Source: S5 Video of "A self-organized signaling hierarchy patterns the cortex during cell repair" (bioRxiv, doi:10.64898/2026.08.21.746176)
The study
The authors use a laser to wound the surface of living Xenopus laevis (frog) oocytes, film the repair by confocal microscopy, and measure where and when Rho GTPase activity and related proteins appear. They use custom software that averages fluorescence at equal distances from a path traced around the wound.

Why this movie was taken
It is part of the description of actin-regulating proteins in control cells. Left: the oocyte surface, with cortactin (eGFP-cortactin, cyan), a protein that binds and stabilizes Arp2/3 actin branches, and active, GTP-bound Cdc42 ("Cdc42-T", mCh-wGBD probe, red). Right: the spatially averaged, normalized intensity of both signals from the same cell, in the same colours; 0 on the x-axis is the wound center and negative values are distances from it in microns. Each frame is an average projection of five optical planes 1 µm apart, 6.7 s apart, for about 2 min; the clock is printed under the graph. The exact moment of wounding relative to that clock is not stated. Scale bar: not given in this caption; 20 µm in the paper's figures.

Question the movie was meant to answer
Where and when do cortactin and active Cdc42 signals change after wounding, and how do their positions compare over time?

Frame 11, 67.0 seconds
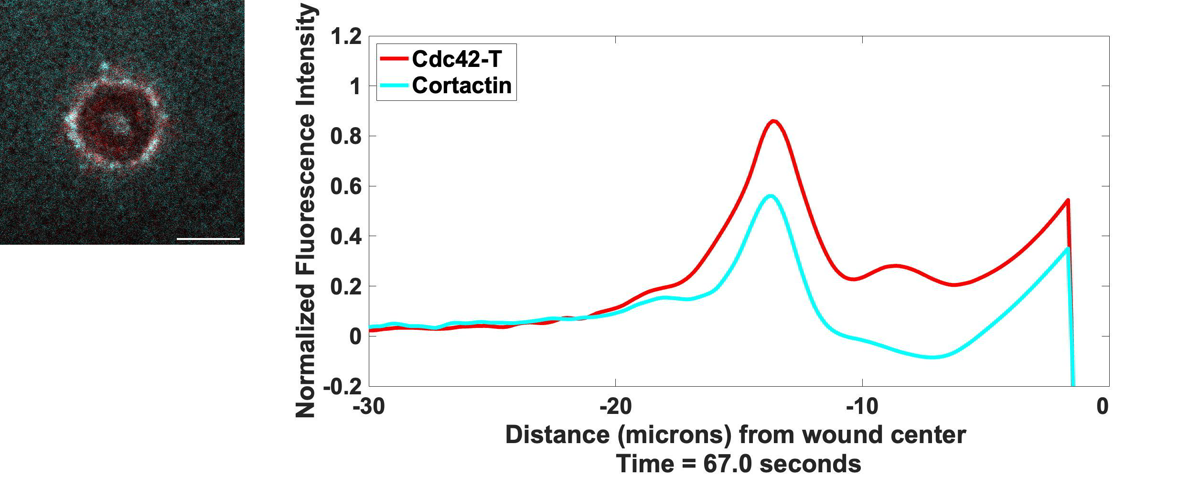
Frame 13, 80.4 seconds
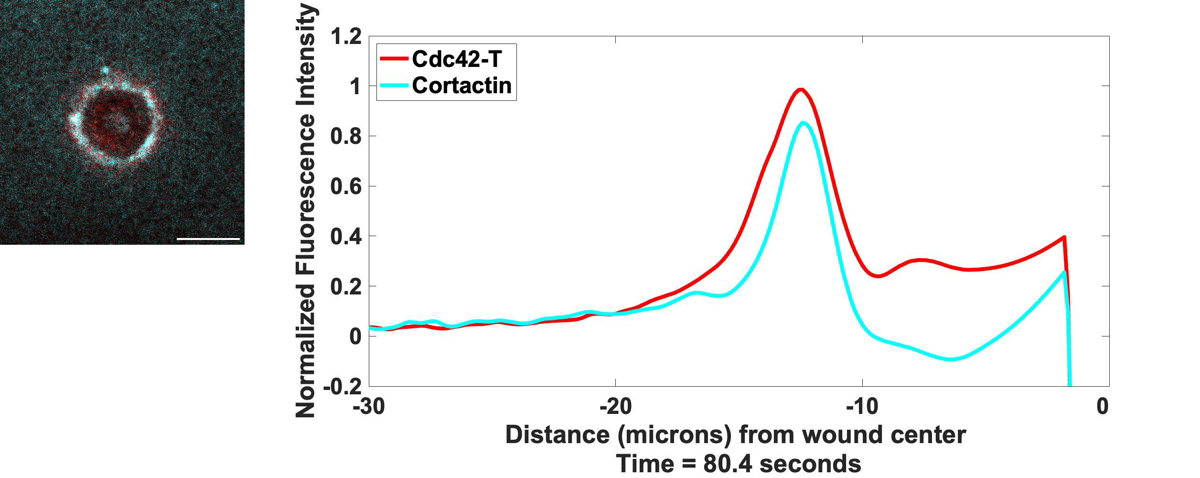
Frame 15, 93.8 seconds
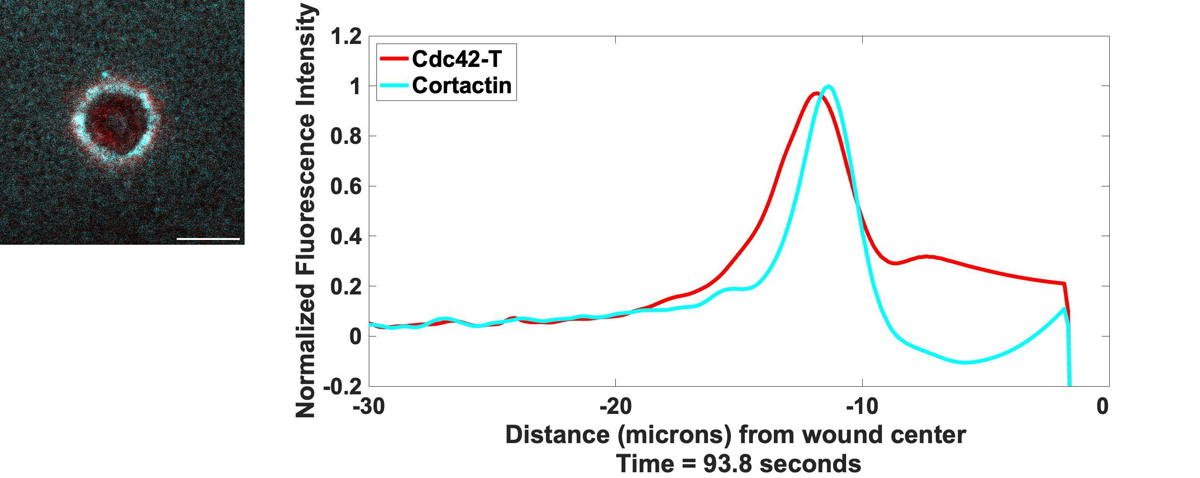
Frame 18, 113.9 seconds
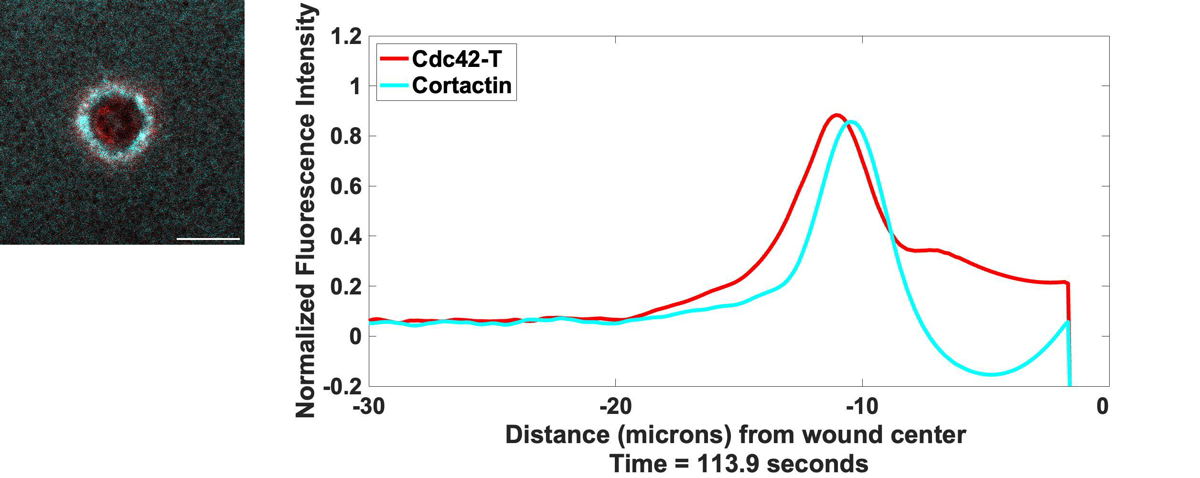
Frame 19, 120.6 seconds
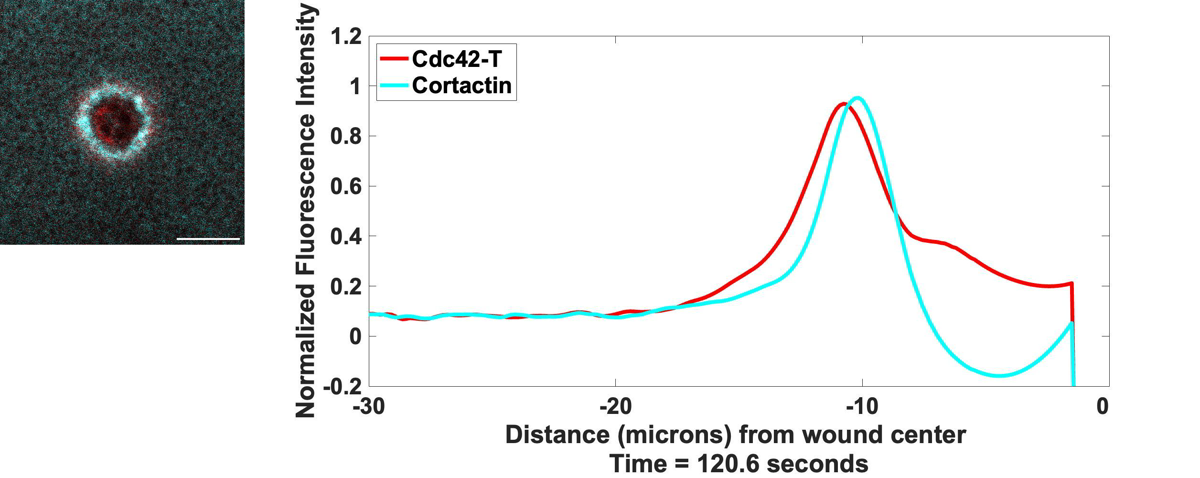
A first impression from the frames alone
Cortactin builds up late yet ends up ahead of the inward-moving Cdc42 zone, the reverse of what a local delayed response predicts. Seen: cortactin peaks about 0.3 µm outside active Cdc42 at 53.6 and 60.3 s, crosses it between 73.7 and 80.4 s, and leads inward by about 0.5 to 0.65 µm from 93.8 s on. Inference: if each piece of cortex simply gathered cortactin about 13 s after its Cdc42 switched on, a zone moving inward at 0.05 to 0.1 µm/s would leave cortactin roughly 0.6 to 1.3 µm behind (outside). The observed lead therefore differs from that expectation by more than 1 µm. Branched actin must be carried inward through the signalling zone by contraction or flow, or cortactin must also respond to an inner cue such as Rho, or be removed preferentially at the trailing edge. The sign change rules out a fixed channel shift.

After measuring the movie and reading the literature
Cortactin drifts to front of Cdc42 ring
Around a healing wound in a frog egg cell, cortactin first gathers slightly outside the ring of active Cdc42 and then shifts to its inner side, as the authors already report; whether the inward sliding of the cell surface contributes is untested.

When a frog oocyte is wounded, active Cdc42 forms a ring that closes on the hole, and cortactin, which marks branched actin, builds up there a little later. The first reader noticed that cortactin starts slightly outside the Cdc42 peak and finishes inside it. In this one cell that is real. The plotted offset runs from -0.38 µm (outside) at 53.6 s through zero between 73.7 and 80.4 s to about +0.65 µm (inside) near 100 s. Image pixels give the same reversal: 0 of 12 sectors inward at 60.3 s, 12 of 12 from 93.8 s on, with no channel shift large enough to matter. Arp2/3, cofilin and p190RhoGAP end in front in 3 of 3 movies, but only p190 starts clearly outside.

It is already in the source paper. The text says these proteins begin centrally or slightly behind and move to the front in 20-30 s, and S4I plots the cortactin crossing for eleven cells. Rho suppression abolishes the lead. The authors propose a cue at the Rho-Cdc42 boundary and some selective removal of cortactin.

What remains is the reader's mechanism, which cannot be settled here: no photoactivation, tag swap or myosin block exists. A delay on a motionless cortex does give the wrong sign late in 4 of 4 movies, as the reader argued. But the cortex moves. Texture outside the ring slides inward in 4 of 4 movies, so an offset computed for static cortex is not the right yardstick.

Does flow explain the lead? Mostly the evidence is against it as a full account. Lag plus measured flow reproduces the late lead only in the main movie; in the other three it gives about zero against an observed 0.7-1.0 µm. Flow clearly outpaces the Cdc42 peak only in the main movie. Even there, the good fit to the whole reversal depends on a slow-start ramp interpolated from one bright spot; texture tracking shows faster flow at that time and then the early outside phase is lost. Flow can cancel trailing; it does not by itself make the lead.

In the single Rho-suppressed cell, outer flow looked several-fold weaker than in the single control, with poorly matched bands. If general, the Rho experiments would change flow and boundary together; that is inference from one pair.

Verdict: observation confirmed and already published; mechanism list partly supported, with a Rho-linked cue or rear removal most likely and transport an untested contributor.

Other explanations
1. Boundary cue (authors). For: lead lost with RGA-3/4GAP-C2 (n=18) and C3 (n=8), Fig 5C and S5D; cortactin abuts the Rho zone in S5A'. Against: Rho suppression may also weaken flow (one cell), so it does not isolate a boundary cue. About 65% as contributor.
2. Preferential removal at the back. For: offset mainly on the outer flank; more total cortactin when Rho is suppressed (Fig 5E,F) and the authors say polarization 'selectively removes cortactin'. Against: turnover not measured; S.D. bands in Fig 5F overlap widely. About 50%.
3. Lag plus cortical flow. For: late lead size in the main movie. Against: fails to give the lead in 3 of 4 movies, and fails the early phase with texture flow. About 30% as substantial contributor.
4. Pure delay on a static cortex: wrong sign late in 4 of 4 movies. Rejected as a full account; could explain the early outside phase in the main movie (-0.11 to -0.65 modelled at 6-13 s lag).
5. Channel shift: excluded.
6. wGBD probe artefact: unlikely, about 5%; authors see the shift for cofilin against Pak2 too (S4L'; text).
7. Texture tracking following ring haze: reduced by outer bands and the pre-wound zero, not excluded.

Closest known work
Nearest paper opened: the source preprint (no PMC id). Same: cortactin crossover, later arrival, front position, Rho dependence, possible selective removal. What is left: only the remark that a static delay has the wrong sign, and an untested flow contribution.
No PMC paper was opened. Seen as search abstracts only: PMC6830327 (branched actin loss alters cortactin/p190RhoGAP interaction, no wound zones), PMC3762189 (cortactin displaces N-WASP from nascent branches, in vitro), PMC6636100 (Xenopus oocyte wounds close with a contracting actomyosin ring), PMC13279283 (contractility-driven cortical flow and GTPase polarity in migrating cells). From memory, not checked: older oocyte papers on cortical flow toward wounds; the searches did not return them, so flow itself should not be called new.

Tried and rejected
Fixed channel shift: rejected. Saturation: negligible. Static lag: wrong sign late in 4 of 4. Lag plus flow as a general account: rejected, 3 of 4 movies fall short. Constant or texture-measured flow in the main movie: misses the early outside phase. Spot-derived ramp: fits, but hand-interpolated from one landmark and at odds with texture flow in frames 9-11; the spot's last position (frame 19, r 11.6) is probably a jump to the ring.
S1 flow control: 1 control and 1 Rho-suppressed cell; 0.26-0.85 versus about 0.01-0.11 µm/frame. Weak: bands are farther from the ring in the suppressed cell (ring near 15-16 versus 17-19 µm early), centres were fitted roughly, correlations are low (0.18-0.65), and frame interval was not established. One S4 early frame (offset +3.24) is a wrong peak and was ignored. The first sector script failed and was fixed. Literature searches in checks found nothing closer.

